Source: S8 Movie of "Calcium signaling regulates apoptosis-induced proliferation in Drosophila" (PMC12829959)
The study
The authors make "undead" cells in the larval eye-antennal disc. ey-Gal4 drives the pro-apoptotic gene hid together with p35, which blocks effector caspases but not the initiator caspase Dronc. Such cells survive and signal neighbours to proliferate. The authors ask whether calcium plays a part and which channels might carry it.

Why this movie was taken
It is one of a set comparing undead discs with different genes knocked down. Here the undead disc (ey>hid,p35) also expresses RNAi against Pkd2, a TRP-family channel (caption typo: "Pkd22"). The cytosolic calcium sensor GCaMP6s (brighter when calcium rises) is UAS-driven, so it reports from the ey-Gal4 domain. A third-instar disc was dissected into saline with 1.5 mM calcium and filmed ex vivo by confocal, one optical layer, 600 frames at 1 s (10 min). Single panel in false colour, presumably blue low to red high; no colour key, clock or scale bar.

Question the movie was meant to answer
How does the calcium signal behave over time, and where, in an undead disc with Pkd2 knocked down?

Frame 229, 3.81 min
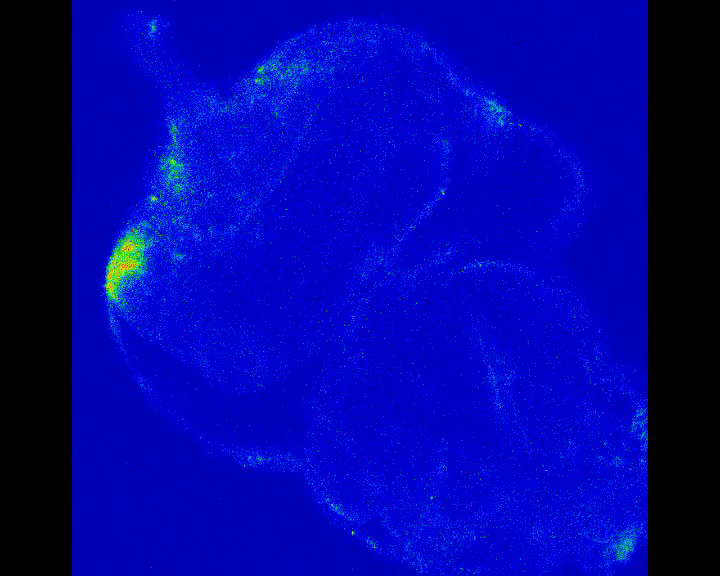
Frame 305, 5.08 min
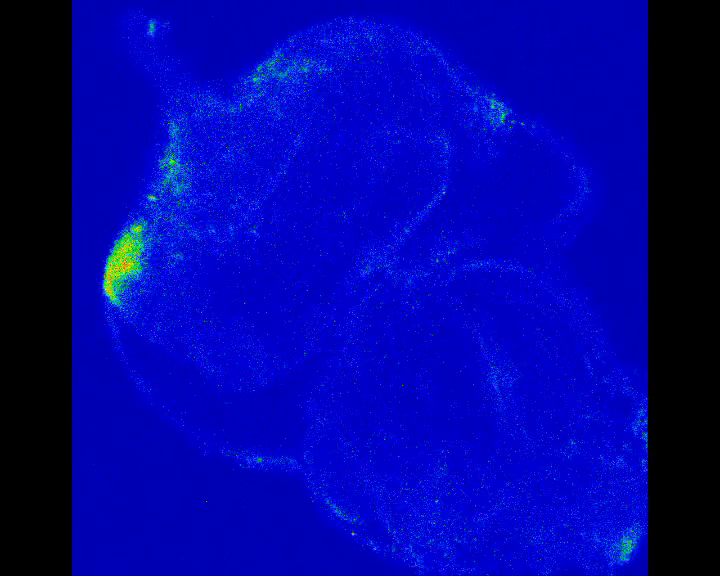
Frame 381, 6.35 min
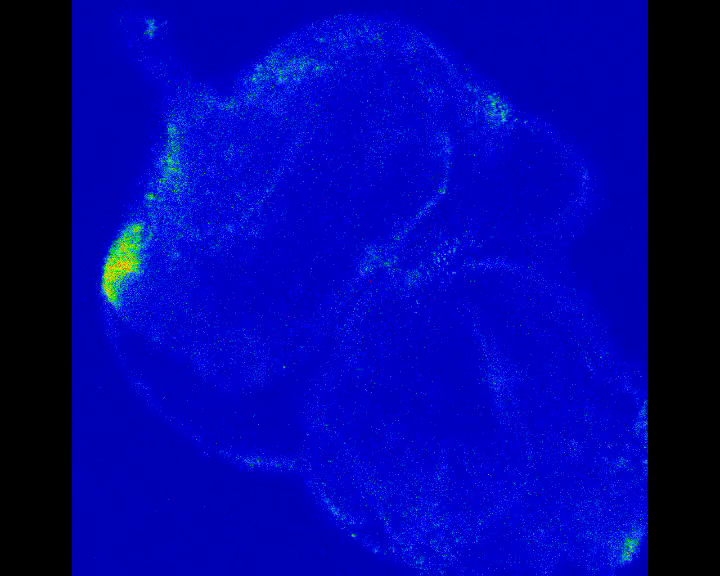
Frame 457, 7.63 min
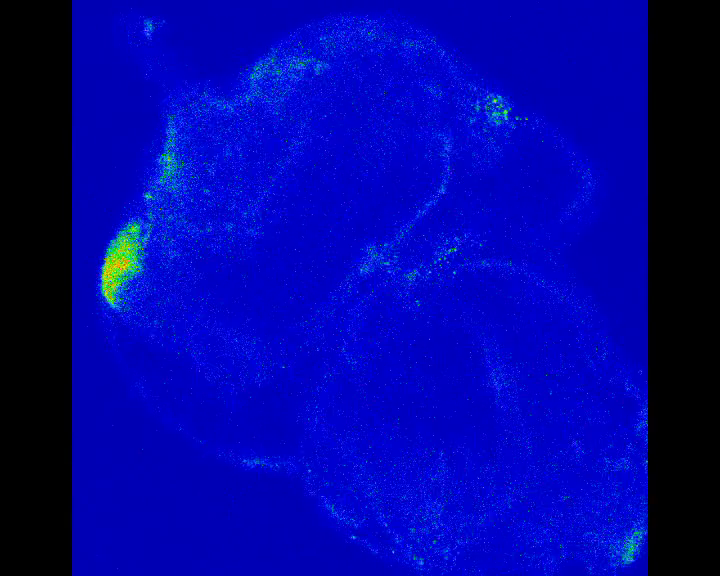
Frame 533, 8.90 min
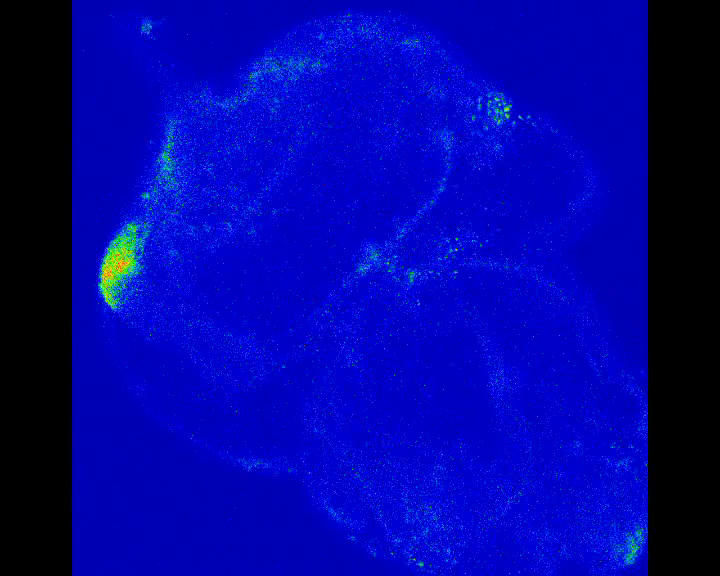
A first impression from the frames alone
A cell-sized site steps to a high GCaMP6s level and stays there for minutes, right after a run of brief pulses beside it. Frames and notes: the small end group pulses at about 2.6, 3.1 and 4.0 min. A spot next to it then rises almost threefold from about 4.2 to 4.6 min. It is distinct in the close-ups at 4.57 to 5.42 min and then declines only slowly. Neighbouring pulses recover in 5 to 8 s, so this looks like a different state. Inference: repeated store release could have led into sustained entry, or pumping may have failed in one undead cell, for example one that is dying or being extruded. Local movement of a sensor-rich cell into the optical layer is the main rival, because the disc drifts slowly and the patch's peak rearranges at the same time.

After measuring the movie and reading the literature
One undead-tissue spot switches to lasting high calcium
In one fly eye disc filled with cells that were ordered to die but could not, a single small spot of the calcium sensor brightened more than twofold in about 20 seconds and stayed bright for over five minutes, unlike the brief flashes nearby, though whether calcium or hidden movement caused it is not proven.

What cannot be tested comes first. The movie has one optical layer, no reference fluorophore and no death marker, so calcium cannot be finally separated from depth movement, and no mechanism is shown.

The disc is undead tissue with Pkd2 knocked down. The paper's whole-disc traces for this genotype are nearly flat. Locally the movie is not. One spot, the only detector hit in this disc, about 8.7 pixels wide at the upper end of the bright margin patch, rises from 57 to 133 on the recovered colour scale with a 10-90% time of 20 s. It appears in place. Its contrast over the ring goes from 0 to 79 while the ring stays flat. With drift followed it remains a separate peak for 5.6 minutes. The first reader's step is confirmed and lasts longer than reported; late values may include a neighbouring pulsing site.

Movement into the layer remains the main rival. The patch drifts smoothly with no jump, and a nearby spot that fades by slow change is about eight times slower. A moving body in S6 leaves a dark lobe as strong as its bright one (1.07), whereas this spot leaves 0.31. I put a calcium rise at about 70%.

The proposed sequence, pulses and then a step, is not supported. Pulses run through the film, and a random time has a 29% chance of one in the previous 15 s and 15% of three in the previous 100 s.

Similar in-place steps were seen by eye in two of five other movies, S3 and S4, with a shorter plateau in S6. RyR RNAi gave none, although 12 of 12 inserted steps were found there. Two results count against a special undead state. The ey-Gal4 control, at a lower threshold, has one weaker, slower, wider lasting rise. In the active discs compact falls are about as common as rises: 19 against 15 in S3, 3 against 4 in S4. An ordinary long plateau is therefore the simplest calcium account, with an injured cell next; sensor-filled cells are known in damaged slices.

The paper's flash definition demands return to baseline, so such steps are left out of the count, yet disc 5 of Fig 2L plots an abrupt lasting rise unremarked. The full traces in S3 and S6 Figs were not supplied. Nearest outside work I opened describes wing-disc spikes, waves and short pulses.

What is new is small: one well-measured lasting step in a knockdown scored as nearly silent. A reference fluorophore in fast z-stacks with a dye for leaky cells would decide it.

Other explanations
(1) Sensor-rich cell moving into the layer from above or below: about 25%. For: continuing drift, patch peak rearranging, other bright spots fading in and out. Against: about eight times steeper than such a fade, no lateral shift, small dark lobe, flat ring. Not excluded.
(2) Noise, colour scaling, splice, saturation: under 3%.
Within the calcium reading:
(3) Ordinary long plateau, as in other discs: about 50%. For: similar events in S3, S4, S6, a weaker one in ey-Gal4 control S1, and an unremarked plateau in Fig 2L disc 5.
(4) Dying or injured cell: about 30%. For: damaged brain slices hold sensor-filled cells; S3 step ends as a rounded bright body. Against: no loss of sensor or shape change here; p35 present. Untested.
(5) Pulses triggering lasting entry: about 15%. For: S4 step starts beside flashes. Against: chance 0.29 and 0.15; no immediate run before the S3 step. Failed calcium pumping: untested, about 5%.

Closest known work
PMC12829959 (source, opened): nearest. Same tissue, sensor and movies; brief flashes described, a plateau plotted in Fig 2L unremarked. Left as new: one localised lasting step in a Pkd2 RNAi disc and similar sites in other movies, which flash counting leaves out.
PMC5317010 (opened, passages): wing-disc calcium spikes confined to neighbouring cells, waves, oscillations. Differs: no minutes-long single-site plateau in passages read.
PMC4980486 (opened, passages): single-cell or small-group pulses when gap junctions are lost. Differs: pulses, not steps.
PMC8601605 (opened, passages): spikes to fluttering; constant activity in some model settings. Differs: tissue-scale.
PMC11232372 (opened, passages): sensor-filled neurons in cut slices tied to damage. Differs: mouse neurons.
PMC3629559 (search listing only): wound calcium flash activates DUOX.

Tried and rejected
In-plane drift or jump; slow depth fade (eight times slower); slow decline (mostly fixed-box effect); pulse run as trigger (chance 0.15-0.29). Absence in control as proof of undead origin: dropped. At the main threshold S1 and S9 gave 0 hits and recovered 12 of 12 inserted 2.3-fold steps each (S8 11 of 12), but at a lower threshold S1 gave 3 hits, one compact: an elongated band going 20 to 34 over about 40 s and lasting about 100 s, wider than a cell. S9 gave 0 at both. Detector counts alone: rejected; 28 hits in 4 movies, S3 has 21 up and 25 down. Of 27 hits outside S8 I viewed seven; one was a moving body, one a transient. Duplicate frames: none. First tracking script stopped before its drift test; rerun in a check.

